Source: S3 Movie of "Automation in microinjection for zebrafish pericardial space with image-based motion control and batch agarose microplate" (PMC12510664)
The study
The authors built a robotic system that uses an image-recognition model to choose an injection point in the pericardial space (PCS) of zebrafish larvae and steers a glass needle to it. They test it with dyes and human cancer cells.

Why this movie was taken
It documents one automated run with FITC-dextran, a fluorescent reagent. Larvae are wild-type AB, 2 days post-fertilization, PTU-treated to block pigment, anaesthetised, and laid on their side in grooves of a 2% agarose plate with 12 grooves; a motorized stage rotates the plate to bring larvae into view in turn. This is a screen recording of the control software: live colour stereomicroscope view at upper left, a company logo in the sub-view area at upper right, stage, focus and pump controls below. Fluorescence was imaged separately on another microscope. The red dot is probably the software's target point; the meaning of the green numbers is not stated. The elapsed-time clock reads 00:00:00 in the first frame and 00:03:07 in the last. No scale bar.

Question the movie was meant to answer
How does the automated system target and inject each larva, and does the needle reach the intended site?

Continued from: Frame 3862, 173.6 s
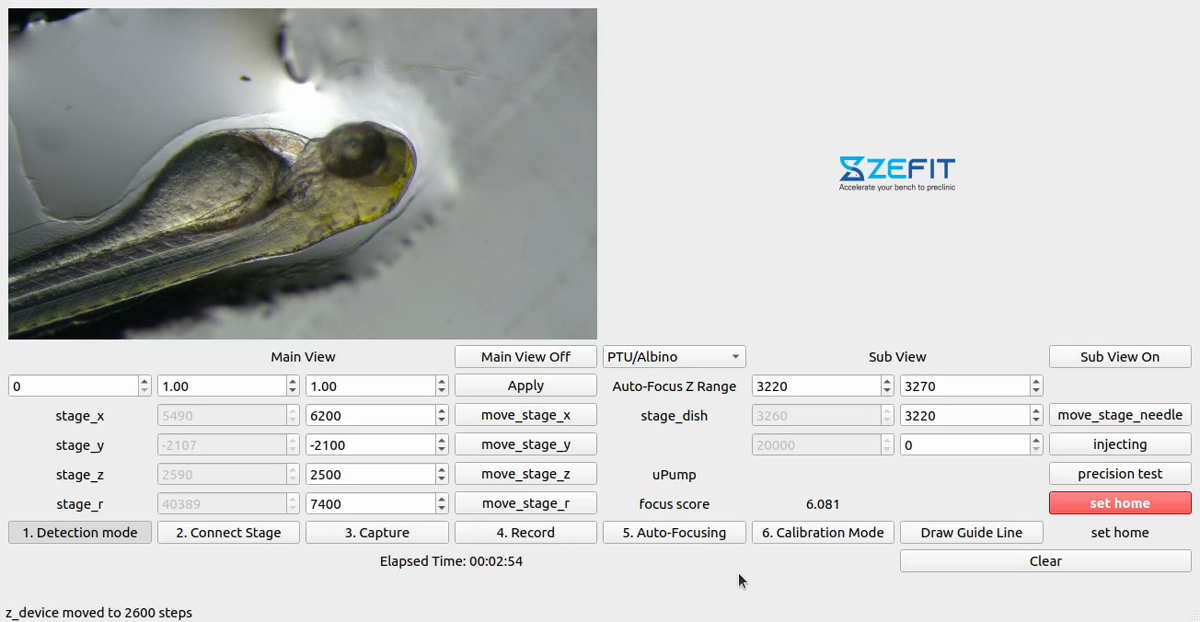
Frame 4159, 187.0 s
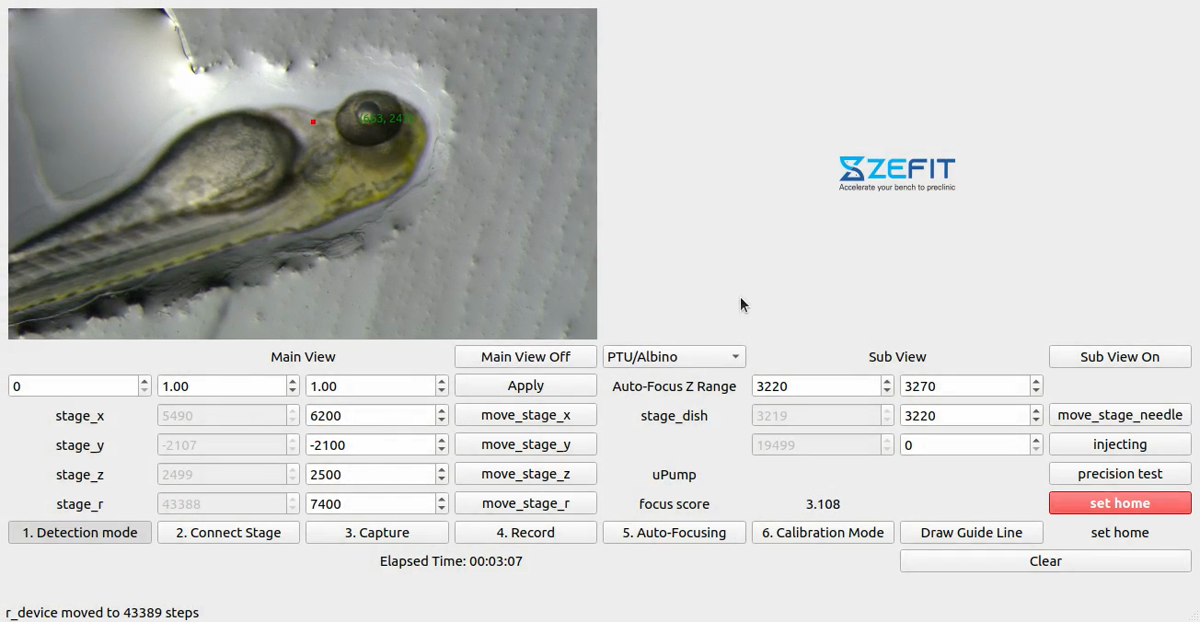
The twelfth larva barely rolls, and its needle overshoots the pericardial space before being drawn back into it. With the injection axis at 20120, a pointed pair of lines crosses the cavity and projects past the ventral wall beside the eye, probably the tip tenting or piercing the far wall. As the axis backs off through 20036 to 20016, the shaft shortens but still ends within the cavity, leaving a small tag on the wall outside it, and it disappears on full retraction. This is the clearest sign of the needle's path reaching the cavity, although a top view still cannot prove its depth.

The cavity does not enlarge while the needle rests, unlike larvae five to eight, so delivery here has no bright-field sign. Its tissue keeps flickering, so the heart is beating; the reddish tissue stays in place and no leak is evident.

The plate then advances to about 43388, 36,000 steps from its first position, and the software reports completion. The groove's edge and surface marks match those around the first larva, so that animal has very probably returned. It lies near side view again, with a smooth yolk and no obvious pericardial swelling about 3 minutes after its injection. Delivery needs the separate fluorescence images.

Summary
Each anaesthetised 2-day-old larva meets the needle as a soft, elastic body. Twelve are treated in turn over about 3 minutes, and in all of them the needle is driven to about 20120 to 20140, then stepped back before a pause.

Some larvae roll enough to expose the hidden eye (first, second, third, fifth, ninth and eleventh), and the turn can begin as the needle is brought down, before it advances (second, 23.3 s; ninth, 132.5 s). The fourth and tenth turn only briefly; the sixth, seventh and twelfth barely turn. Most roll back as the needle eases or leaves; the second and ninth stay turned, probably held by agarose. The pericardial region flickers while the head is still during the pause, so hearts keep beating with the needle in place. No spreading bleed or yolk leak is seen. At 187.0 s the groove matches that at 0.0 s, so the first larva has very probably returned, without obvious swelling.

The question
Targeting is clear: the software marks a point in the pericardial region, refocuses, advances, backs off, pauses for confirmation, withdraws and rotates the plate.

Reaching the site is well supported in projection. Needle lines cross the cavity in the third (about 45 to 48 s), seventh (103.6 s), tenth (about 151 s) and twelfth (about 176 s) larvae and vanish on withdrawal; fainter lines appear in the first, ninth and eleventh. In the seventh and twelfth the tip projects past the far wall, then is pulled back inside. A top view cannot prove depth.

Delivery is probable in some but not shown directly. In larvae five to eight the clear space deepens by about a fifth to a third while the needle rests, and stays enlarged after it leaves. In the same system's phenol red and trypan blue runs, dye enters during this pause. The twelfth shows no enlargement, which does not exclude a small dose. FITC-dextran itself needs the separate fluorescence images.

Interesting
1. Larvae five to eight enlarge their pericardial space with the needle still (for example about 76 to 78.7 s), whereas the twelfth does not. I am sure of the change, fairly sure that fluid contributes, and less sure how much is slow recoil. Matching each larva's enlargement to its later dextran signal, with a needle-only control, would test it.

2. In larvae three, five to eight and eleven, blood shifts from mid-cavity to a band along the yolk front, beginning under load in the sixth. Compression of the heart, then fluid pressure around it, may back blood up at the venous inlet; that is a guess. High-speed imaging of chamber filling before and after injection, at several volumes, would show whether filling is impaired.

3. Similar needle travel turns some larvae and not others, and the tenth snaps back within about 0.3 s of its peak (147.6 s). Groove fit and line of force may set the roll, and the snap may be puncture or rebound. A force-sensing needle would separate these.

